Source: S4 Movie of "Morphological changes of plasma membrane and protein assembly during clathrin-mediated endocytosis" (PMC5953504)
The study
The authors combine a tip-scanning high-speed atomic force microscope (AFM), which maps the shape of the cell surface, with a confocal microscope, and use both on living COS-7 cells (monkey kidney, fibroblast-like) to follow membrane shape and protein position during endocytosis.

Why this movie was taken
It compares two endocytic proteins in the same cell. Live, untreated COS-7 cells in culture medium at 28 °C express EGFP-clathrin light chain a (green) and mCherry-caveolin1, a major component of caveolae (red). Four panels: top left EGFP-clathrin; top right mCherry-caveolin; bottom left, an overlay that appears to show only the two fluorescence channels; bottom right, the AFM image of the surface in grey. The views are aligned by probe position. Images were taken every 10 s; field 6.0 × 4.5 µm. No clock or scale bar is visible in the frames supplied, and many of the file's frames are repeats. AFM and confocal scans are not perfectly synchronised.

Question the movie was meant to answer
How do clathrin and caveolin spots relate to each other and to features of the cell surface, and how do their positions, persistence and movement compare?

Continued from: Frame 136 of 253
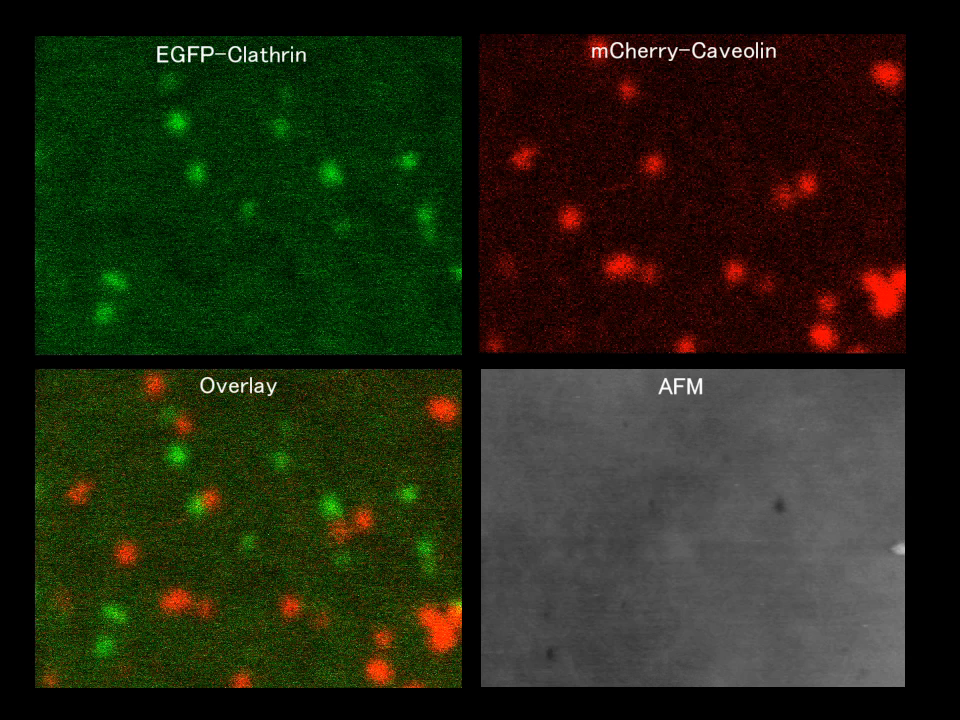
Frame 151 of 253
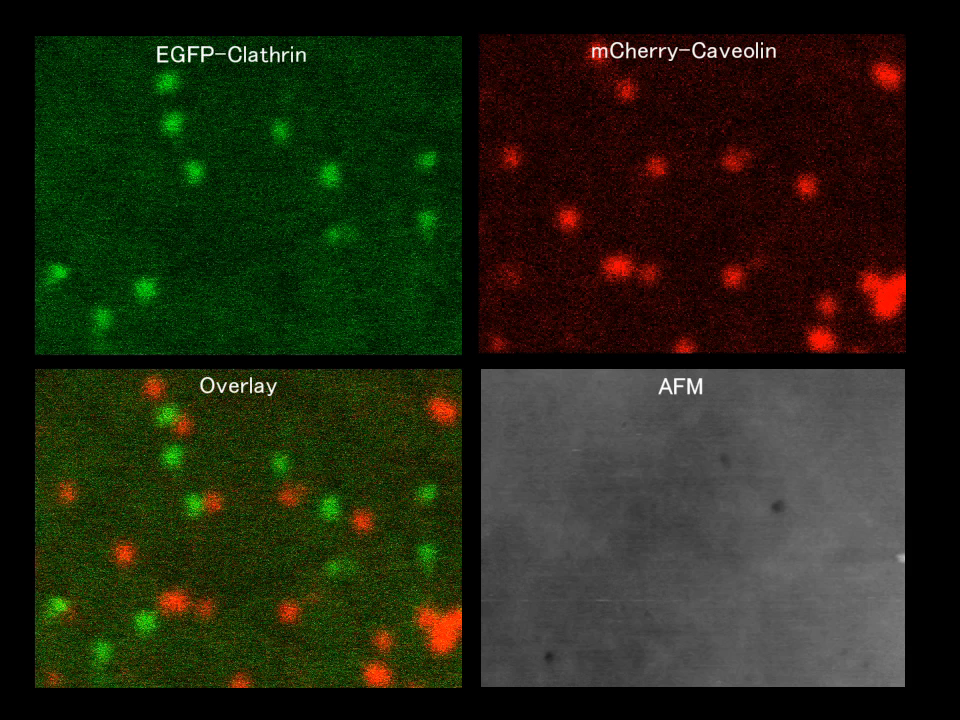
A pit opens at the upper-centre site over the clathrin that reappeared there. The caveolin-free coat first lies under almost flat membrane; a small depression then appears in line with it and is distinct by the end, while the coat becomes brighter. This again supports coat assembly before an opening wide enough for the tip to detect, and it happens about a minute after the earlier coat left the same place, so the site is being used again. The deepest and upper-right pits stay open over their coats.

The wandering caveolin domain lingers beside the upper-right coat, then appears about 0.85 µm away, on that coat's other side. The coat and pit barely change, further weakening shared assembly. Rapid transport is likely, but loss of one domain and arrival of another is possible.

Near the top edge, clathrin returns within 10 s to the place it had just left beside anchored caveolin. Such a quick return could be the same structure moving back toward the surface, or rapid new recruitment. Another clathrin spot moves about 0.6 µm away from the deepest pit and then partly back, and one appears abruptly against dim left-edge caveolin. Neither has a resolved pit, so mobile clathrin-bearing organelles remain plausible.

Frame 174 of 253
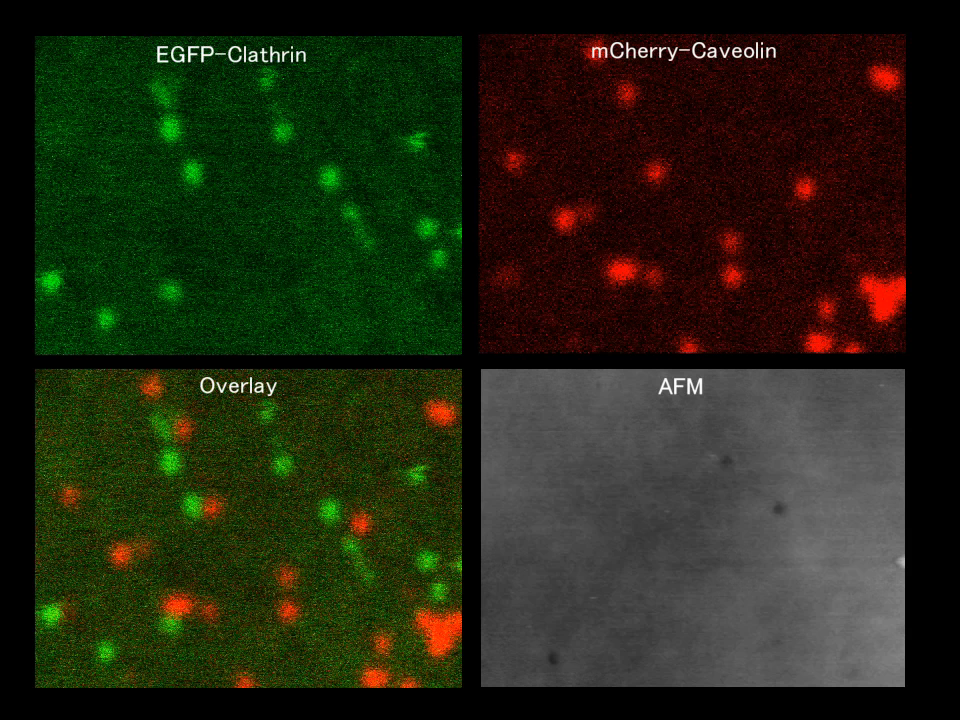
Three clathrin coats keep their pits open, so the upper-centre site has now joined the two long-lived ones. Its depression deepens while its coat stays bright and caveolin-free, strengthening the order of coat first, detectable opening later. The upper-right pit looks slightly smaller by the end, but its coat does not fade, so this is not yet closure.

The wandering caveolin domain moves in every 10 s image: about 0.9 µm to a weak clathrin group, 0.3 µm back, then 0.55 µm to rest near an anchored caveolin domain. The clathrin group shifts in a different direction, so the two do not travel together. A back-and-forth mobile caveolar carrier fits best.

A raised patch lies within about 0.15 µm of that pit-free clathrin group and shifts along with it, as expected if a clathrin-bearing organelle presses the membrane up from below.

The clathrin spot that left the deepest pit moves about 0.35 µm further and ends up abutting bright, anchored caveolin; with no pit there, it is probably a mobile organelle. Near the top edge, clathrin brightens and then fades while its caveolin neighbour stays, but such swings are too brief to separate turnover from movement in depth.

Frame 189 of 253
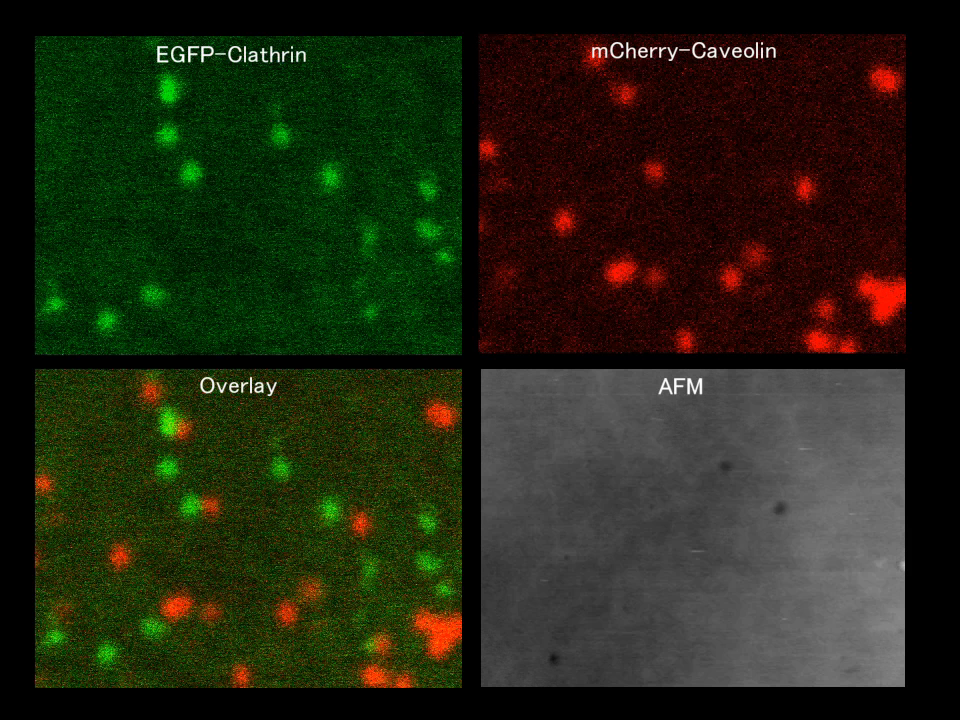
The three coats with open pits still have not completed endocytosis. At upper centre the depression becomes more distinct while coat and pit shift together by less than 0.1 µm, as expected of one structure. A weaker clathrin spot drifts about 0.25 µm toward that coat and then nearly vanishes, without a resolved pit of its own.

Near the top edge, clathrin brightens steadily beside the anchored caveolin domain, roughly doubling, through renewed recruitment or movement nearer the focus. No pit is resolved.

The clathrin spot abutting the bright caveolin moves about 0.25 µm away, so that contact was passing. Another near the right edge travels about 0.7 µm, first ragged and then compact, which favours a mobile organelle. Two caveolin domains hold nearly still for 10 s and then each shift about 0.35 µm, again suggesting intermittent transport, while most caveolin stays anchored.

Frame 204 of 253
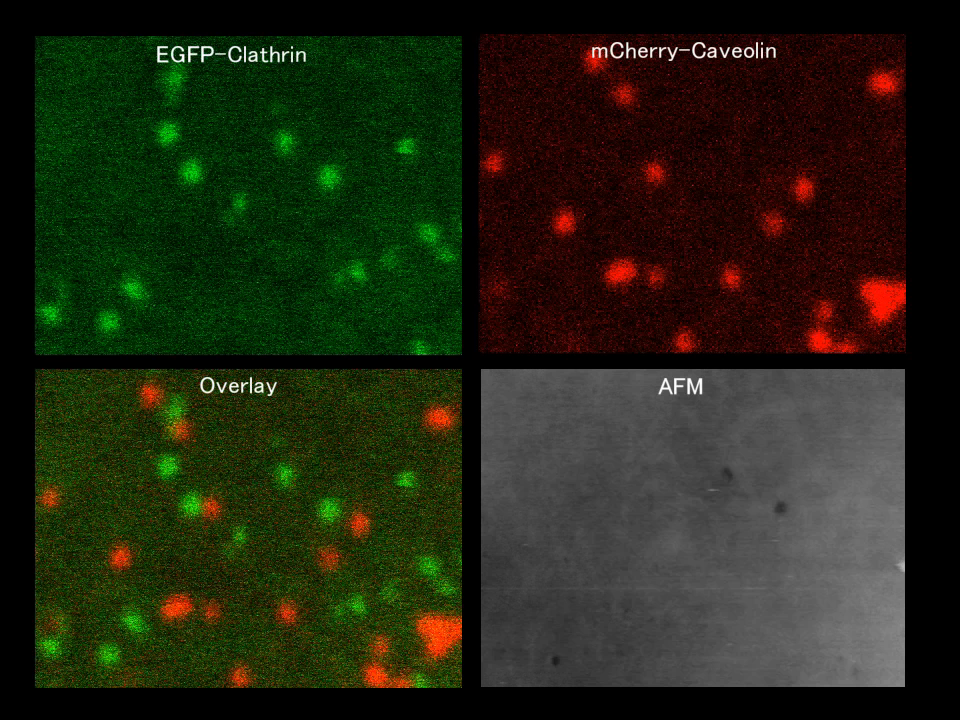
The coat near the top edge is lost or breaks up soon after its bright phase: its clathrin first stretches toward the anchored caveolin domain, then drops sharply to a faint elongated remnant, while the caveolin holds position. Partial uncoating fits, but the stretching also suggests a mobile clathrin-bearing organelle, and no pit is resolved.

The upper-centre pit and its coat shift together by about 0.1 µm. Its opening widens and keeps its depth while the coat stays bright, so it is not closing; its irregular outline comes partly from a disturbed scan line close by. The deepest pit looks smaller over a retained coat, while the upper-right pit is steady.

A raised patch comes and goes below the upper-right pit without an aligned clathrin spot, so membrane swelling is not specific to coats. A weak clathrin spot then appears about 1 µm away, next to a fainter raised patch; a moving organelle could link the two, but identity is not shown.

One dim caveolin domain moves about 0.5 µm, mostly late, back toward the upper-right coat without reaching it. Several weak clathrin spots also shift or appear away from pits, probably mobile organelles, while most caveolin stays anchored.

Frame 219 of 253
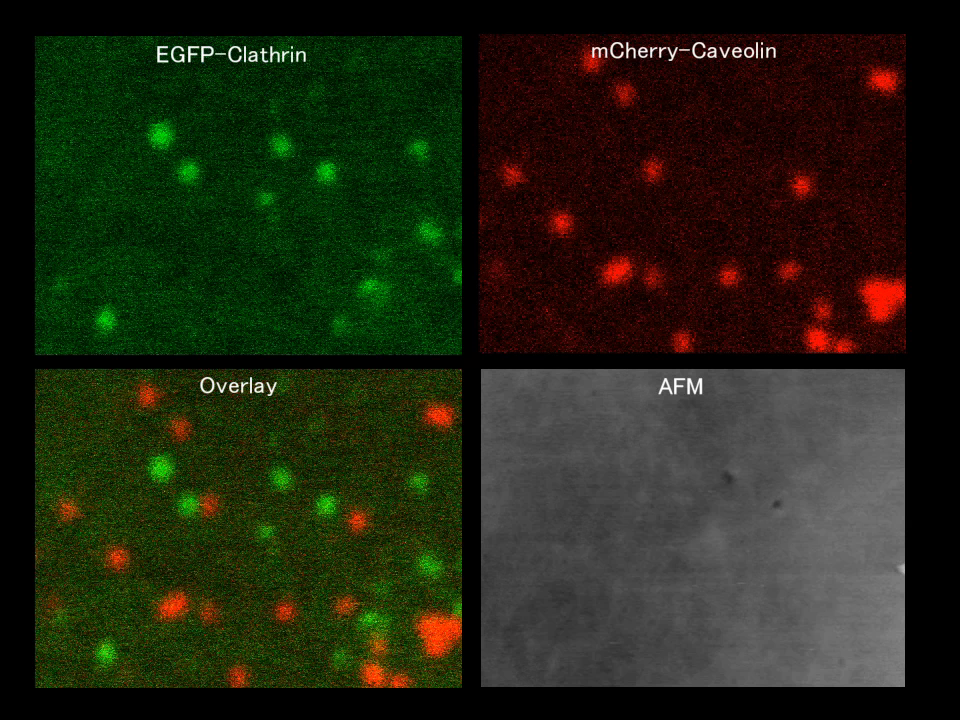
The deepest, longest-lived pit probably closes at last. Its dark opening near the lower-left corner is clear in the first image and gone 10 s later, with a small, low bump in its place, while its caveolin-free clathrin coat stays put and even gains some signal. Closure before uncoating would give this order. The cap is slight, so other closures could easily be missed; scission is unseen, and one scan cannot rule out a brief narrowing.

The upper-right site shows what may be the start of closing: a compact bump rises on one side of its pit, then the opening shrinks to less than half its earlier area over a retained coat. One-sided growth fits the asymmetric, actin-dependent closing described by other work (PMC10393992), though actin is not imaged here. The upper-centre pit persists.

Two clathrin spots flanking the deepest pit vanish without resolved pits, and the top-edge remnant disappears beside its anchored caveolin. The weak central clathrin spot moves about 0.4 µm onto a raised patch already there, so either it did not initiate that swelling or the unsynchronised scans caught one moving organelle at two moments.

One dim caveolin domain moves about 0.55 and then 0.2 µm, and the left-edge one shifts late.

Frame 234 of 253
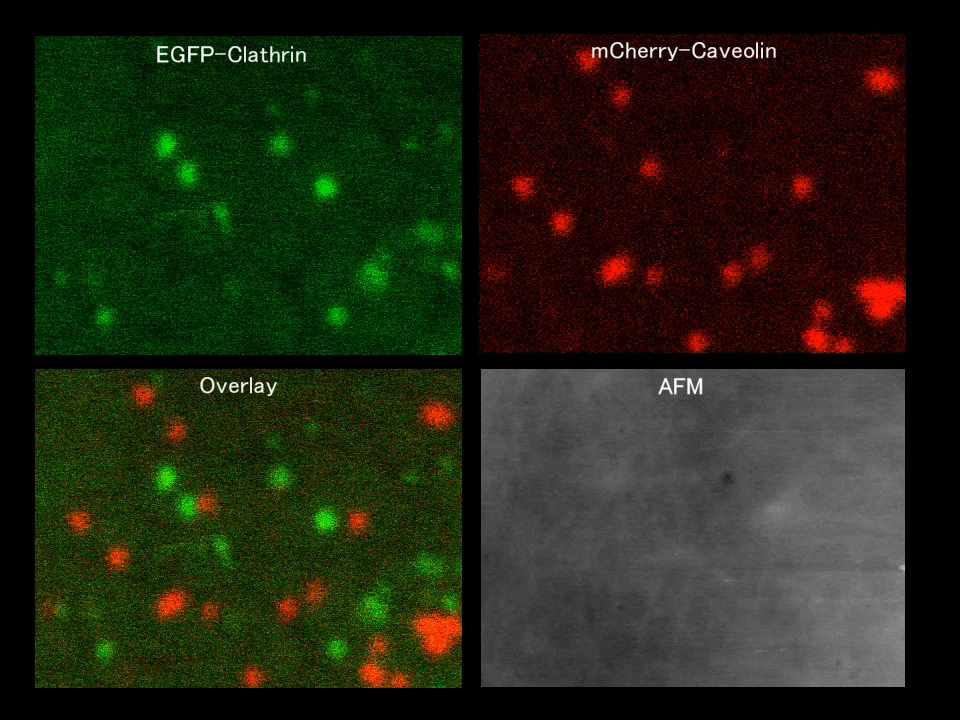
The upper-right clathrin site now shows the clearest closing sequence so far. Its long-lived pit disappears and a compact bump takes its place, while the coat brightens by about a fifth instead of leaving; the bump then broadens and lowers as the clathrin, still bright, moves about 0.2 µm. A membrane swelling, perhaps actin-driven, probably capped the pit, and the shift could be a coated vesicle beginning to leave after scission. Scission is unseen, and the brightening may reflect late recruitment or a change in depth.

A second swelling rises over the bright upper-left coat, which has no resolved pit and also gains signal. The same closing step at a pit too narrow for the tip would look like this.

The deepest pit does not reopen and its coat dims at the end, so closure followed by uncoating fits. The upper-centre pit stays open over a steady coat. A new caveolin-free clathrin spot near the lower edge brightens quickly without a pit, probably a coat assembling.

The weak central clathrin spot travels about 0.7 µm with a trailing tail, more like a mobile endosome than a pit. One dim caveolin domain moves about 0.45 µm toward an anchored neighbour, while most caveolin stays put.

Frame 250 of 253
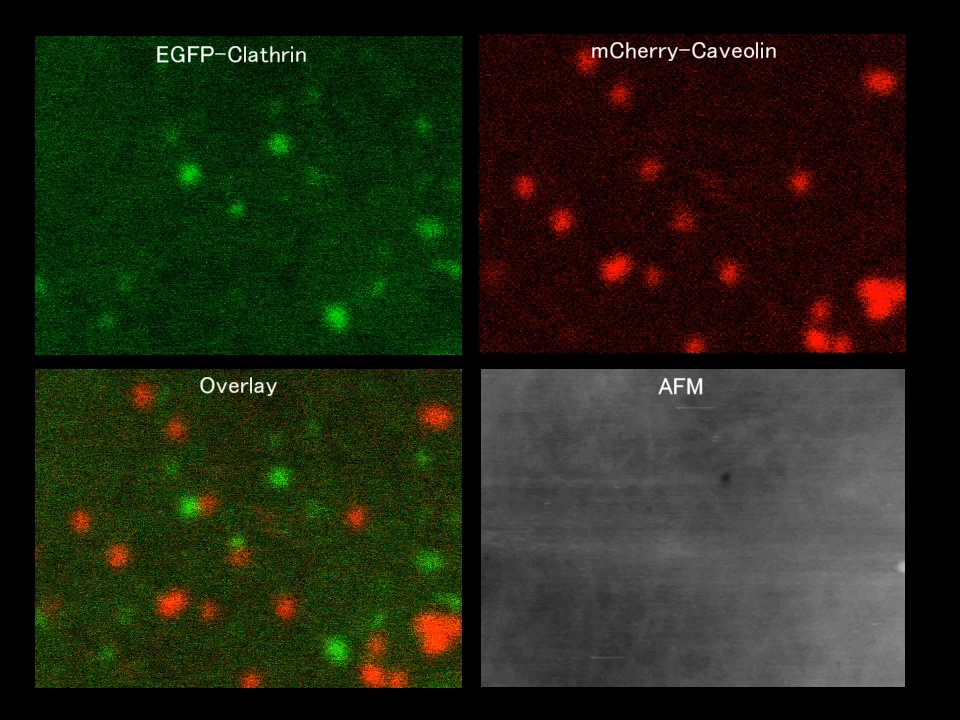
Two capped coats now come off together. At the upper-right site, the open pit closed under a swelling, the swelling sank, and clathrin then fell by about three quarters, leaving a faint remnant shifted about 0.2 µm. The bright upper-left coat, swollen over without a resolved pit, follows the same course: its swelling sinks and more than half its clathrin goes within 10 s. This fits uncoating after closure, although scission is unseen and inward movement would also dim the coats. The deepest pit's coat fades further over its closed membrane, supporting the same order. At upper centre the pit stays open over a steady coat, and the newly assembled coat near the lower edge is now the brightest, with no pit yet.

A dim, mobile caveolin domain disappears as another appears about 1.1 µm away beside the travelling clathrin spot, which lies on a low raised patch. Rapid transport or a separate arrival is possible, and there is no pit to suggest shared entry.

Most caveolin remains anchored. Across the movie, resolved pits align mainly with clathrin, whose sites turn over, while caveolin largely occupies separate, longer-lived sites, with a few mobile exceptions.

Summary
The COS-7 membrane runs two largely separate systems: clathrin coats that assemble, deform membrane and disassemble, and mostly stationary caveolin-1 domains, probably caveolae. The file holds 34 different images; at 10 s each it covers about 330 s.

The deepest pit stayed open over its coat from frame 1 until just before 219 (at least 280 s), closed with only a low bump, and its clathrin fell over the next 40 s. The upper-right pit opened over existing clathrin by about 40, stayed open about 240 s, gained a one-sided bump at 211, was capped by 226 and lost its clathrin by 250. A small upper-left pit closed under a swelling at 76 and lost clathrin by 99. At upper centre, one coat without a resolved pit swelled at 99 and lost clathrin by 106; clathrin returned there by 129, and a pit opened by 144 and was still open at 250. Another pitless upper-left coat swelled at 226–234 and then lost its clathrin. Coat, opening, capping and then uncoating explains this order, although scission was not seen.

Most caveolin persisted, drifting about 0.2 µm with the field. A few dim domains and some pit-free clathrin moved 0.1–1.5 µm between images, probably as carriers or endosomes; raised patches lay near some of this mobile clathrin.

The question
Clathrin and caveolin occupy mostly separate sites. About 22% of clathrin spots lie within 0.35 µm of caveolin, no more than random placement gives (22%), so the pairs need no special link. Some pairs stay side by side for over 100 s, one overlapping partly (76–151), and can separate by losing clathrin alone (114). About 12% of clathrin detections sit over a clear depression, against 0.3% for caveolin and 1.4% for random places. When images are averaged, however, at least two anchored caveolin domains carry faint dimples several times shallower than clathrin pits, probably caveolar openings. In other COS-7 work 89% of pits were clathrin-coated and 9% caveolar, with openings near 118 and 70 nm (PMC6593877). One lower-right depression (1–61) matched neither protein. After 120 s, 71% of caveolin but 32% of clathrin spots still had a spot in place; after 240 s, 61% and 12%. Diffraction, imperfect synchrony, unknown depth and one cell limit claims about contact, identity and exact lifetimes.

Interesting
1. Two pits stayed open about 4–5 min, far beyond the roughly 1 min lifetime of ordinary clathrin pits in other cells (PMC2731173). In the authors' untreated companion movie of clathrin alone, pits stay open about 110–260 s, so slow closure may be general here, through 28 °C, the tip or overexpression, rather than a fault at these sites. Dynamin and cargo imaging at 37 °C, with and without scanning, would test this.

2. Swelling just before clathrin loss recurred at several coats (upper left, upper centre, upper right), with clathrin falling 10–30 s after the swelling began, and twice it began on one side of the pit (69, 211). Asymmetric closure depends on Arp2/3 actin (PMC10393992), and branched actin gathers at stalled sites in other human cells (PMC9217951). The tall cap at the slow upper-right pit fits, but the equally slow deepest pit had only a low one. Mobile clathrin also came with bumps, so a bump alone is not proof. An actin marker, faster AFM and Arp2/3 inhibition would help.

3. The upper-centre site was used twice: its coat left at 106 and clathrin was back by 129, now with a visible pit. A nucleation hotspot is likelier than chance at so small a distance, but one case gives low confidence and movement in depth could mimic it. Counting returns to emptied sites against random positions, with AP2 as a surface-only marker, would test it.

